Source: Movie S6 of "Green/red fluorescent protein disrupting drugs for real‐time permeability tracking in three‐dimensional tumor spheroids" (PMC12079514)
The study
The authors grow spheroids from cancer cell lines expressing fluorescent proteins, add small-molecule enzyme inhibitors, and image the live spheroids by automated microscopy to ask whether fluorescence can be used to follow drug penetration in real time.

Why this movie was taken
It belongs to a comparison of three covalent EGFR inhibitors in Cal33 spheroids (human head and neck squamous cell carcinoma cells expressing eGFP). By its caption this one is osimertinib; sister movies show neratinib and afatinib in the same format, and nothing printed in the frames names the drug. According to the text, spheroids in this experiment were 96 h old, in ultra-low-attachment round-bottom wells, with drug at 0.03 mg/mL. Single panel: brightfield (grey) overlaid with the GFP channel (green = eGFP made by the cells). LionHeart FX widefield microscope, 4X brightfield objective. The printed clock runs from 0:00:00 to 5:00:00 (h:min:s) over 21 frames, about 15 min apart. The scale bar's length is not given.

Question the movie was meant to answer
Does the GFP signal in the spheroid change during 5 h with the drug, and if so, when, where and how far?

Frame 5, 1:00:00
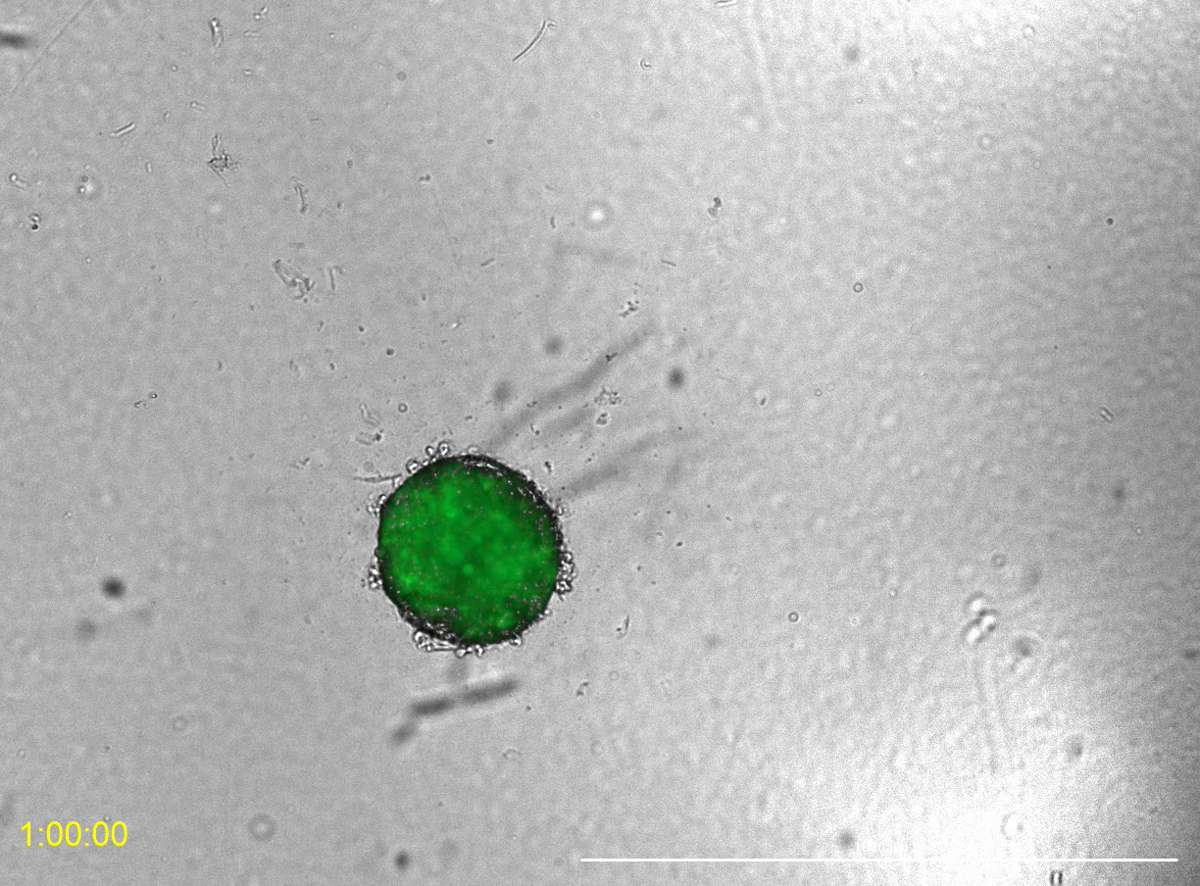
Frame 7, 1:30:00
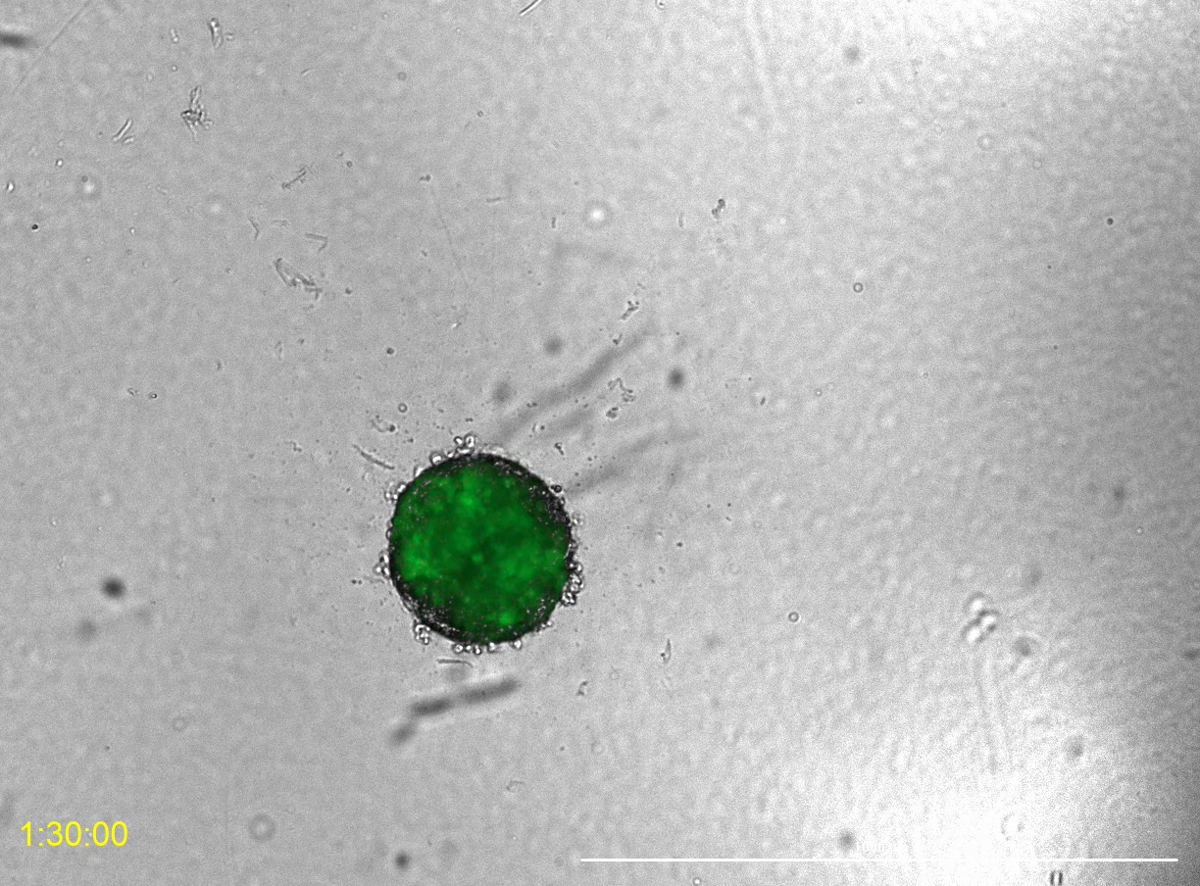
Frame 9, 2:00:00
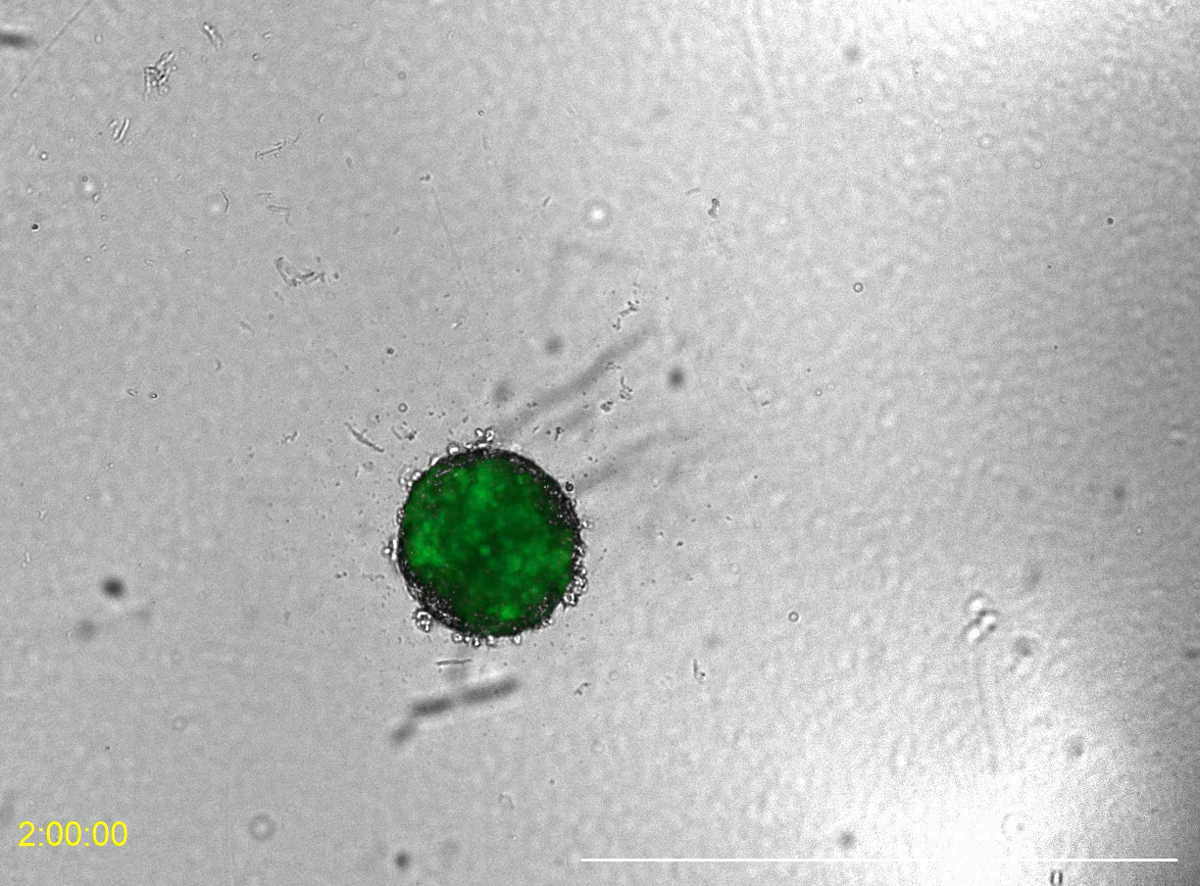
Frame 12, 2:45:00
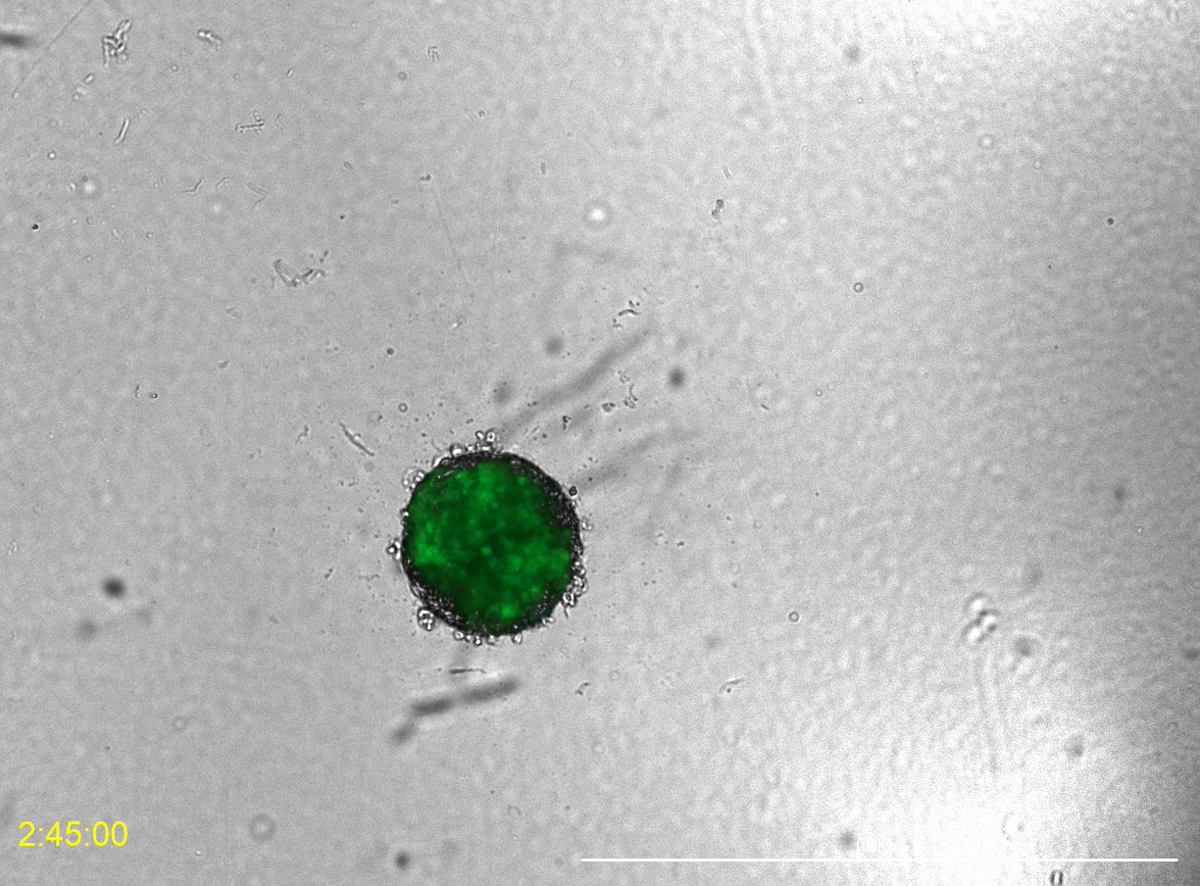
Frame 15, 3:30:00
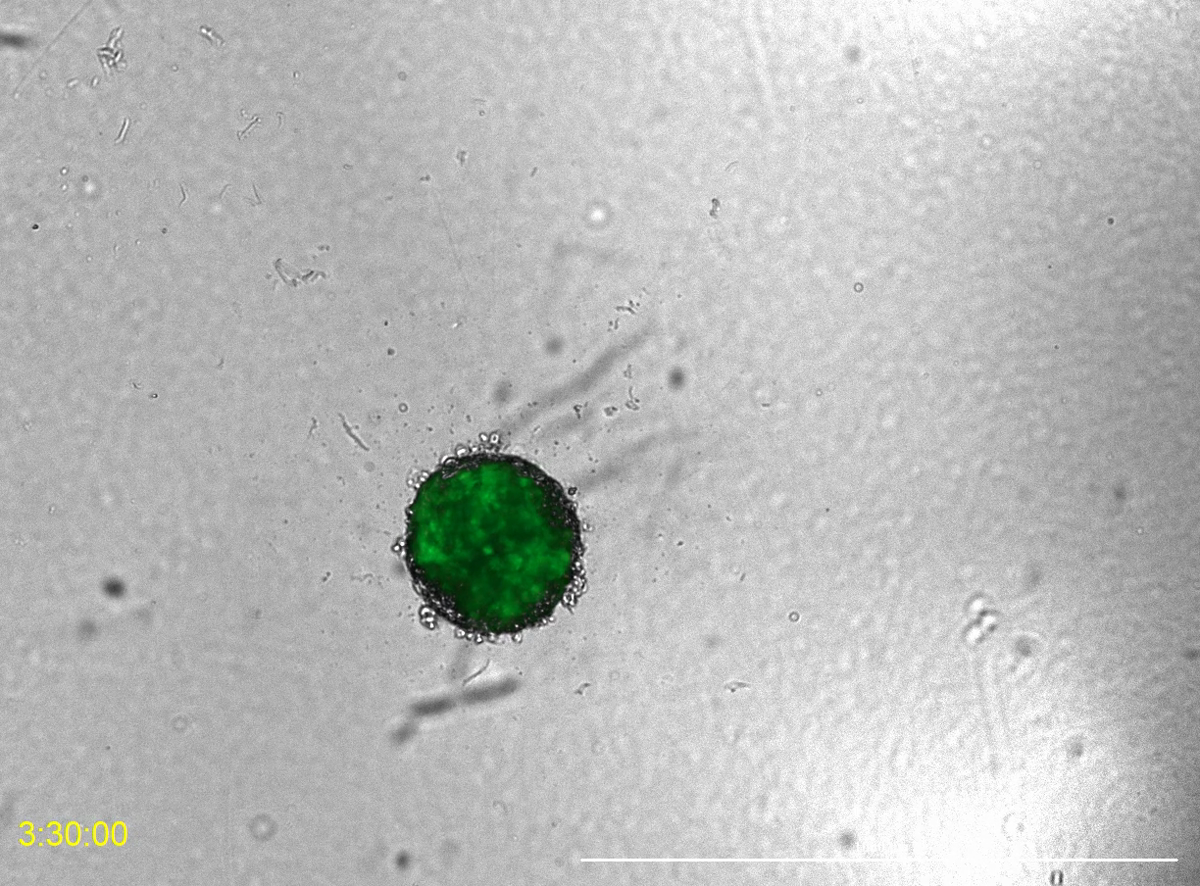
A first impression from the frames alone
EGFP fades through the tissue as a mosaic, without an inward front. Seen: as the summed signal falls to about 41% (earlier notes), the middle dims at least as much as the arc-free edge, and no ring advances. A near-uniform disc becomes a mosaic of bright groups and dark lanes. Established: a drug that binds strongly as it enters is expected to affect outer cells first. Inference: osimertinib may permeate quickly and injure cells according to their own sensitivity, or follow routes between cell groups. The same pattern could also be an unmasking effect: losing the diffuse light of the caps above and below would lower the middle and reveal expression differences that were always there.

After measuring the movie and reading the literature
Tumour ball's glow fades everywhere, leaving bright patches
In one tumour spheroid given osimertinib, the green glow fades at about the same pace from edge to middle and turns patchy, whereas a spheroid given neratinib darkens from the outside in; the paper already plots this difference and pictures the patchiness.

What cannot be tested here comes first: nobody measured drug, sectioned the spheroid or filmed a vehicle control, so the cause of the pattern is inferred. The numbers come from one osimertinib spheroid.

The observation holds. In the GFP-only copy of the movie, total eGFP falls to 41% in five hours. The drop is half done at 57-60 min in five of five radial bins. The rim keeps somewhat more than the centre, by a margin that depends on how radius is defined, and the right-hand edge is an exception. The same measurement finds a strong front with neratinib, where at one hour the centre is intact and the rim is at 0.22. Widefield imaging could therefore have shown a front.

The mosaic is real in projection: fine contrast relative to the mean nearly triples, while its absolute size barely changes. That constancy suggests unmasking. Yet the early pattern does not simply stay while haze leaves. Its strength halves along with the mean, 0.51 against 0.50 by frame 9, and correlation falls from 0.95 to 0.56 by frame 6 while the spheroid rotates in plane by only 0.07 rad and debris focus is steady. Patch retention varies about twofold and does not follow starting brightness, though it partly follows radius.

One control weakens this. The afatinib spheroid, before it dims, already loses pattern correlation to 0.72 and slope to 0.81, so movement alone scrambles some texture, and rolling out of plane is unmeasured. Some unmasking is likely.

The best reading is fast spread of osimertinib, then loss set cell by cell, with unmasking added. Flow cytometry in the paper supports unequal cells, with a dim peak and a bright tail, at a lower dose and younger age. Direct damage to eGFP, death with leakage, and uneven drug are not separated. The centre dip may be optical; neratinib's visible core argues against a large effect.

Of two other Cal33 drugs, afatinib repeats front-free fading into a mosaic and neratinib does not. Untreated and DMSO spheroids stay bright.

The main point is already in the source. Figure 4b plots osimertinib's flat profile beside neratinib's ring, the text contrasts them, and Figures 4a and 7c picture the mosaic. Doxorubicin, in the nearest other paper opened, shows deep but graded entry. What remains new is a small measurement with a movement caveat, so interest is low.

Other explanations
1) Pure unmasking of fixed differences: FOR, constant fine SD and early-late r above null. AGAINST, old-pattern strength halves with the mean; identical texture explains 14% of frame-9 and -2% of frame-21 fine variance, proportional fading 31% and 20%. About 18% as sole cause; likely a contributor.
2) Optical attenuation of deep light by injured outer cells: FOR, dark granular surface, radius correlation 0.42, paper suspects optical quenching at high osimertinib. AGAINST, neratinib's core stays visible inside a dark rim. About 17%; may explain the centre dip.
3) Superficial shell loss only: rim keeps more than centre. About 3%.
4) Bleaching or display: untreated and DMSO rows stay bright. About 2%.
5) Routes between cell groups: not testable; dark lanes are not shown to be drug paths.

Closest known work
PMC12079514 (source, opened) is nearest: it plots the missing front and pictures the mosaic. New here: only the patch contrast, early-late correlation and movement check, in one spheroid.
PMC6572593 (opened): doxorubicin accumulates as a gradient through nearly the whole spheroid, while a larger toxin stays in the outer 50-70 um. Same question of depth by drug; differs in reading the agent itself, in still seeing a gradient, and in not studying a mosaic.
PMC7647397 (opening seen, a check, not opened): scattering shapes widefield signals, in brain. No independent report of osimertinib mosaic fading found.

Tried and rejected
Onion-peel inversion of the radial profile: inner shells negative and noisy, so no hollow-core claim. Late afatinib rim bin: unusable, mask radius shrinks 91 to 67 px. Elastic alignment raised r only to 0.50. Afatinib as movement control: pattern correlation drops to 0.72 with no dimming, which weakens the osimertinib reading. Afatinib's fine SD does fall (11.9 to 6.3), unlike osimertinib's, so the two mosaics are not the same in detail.

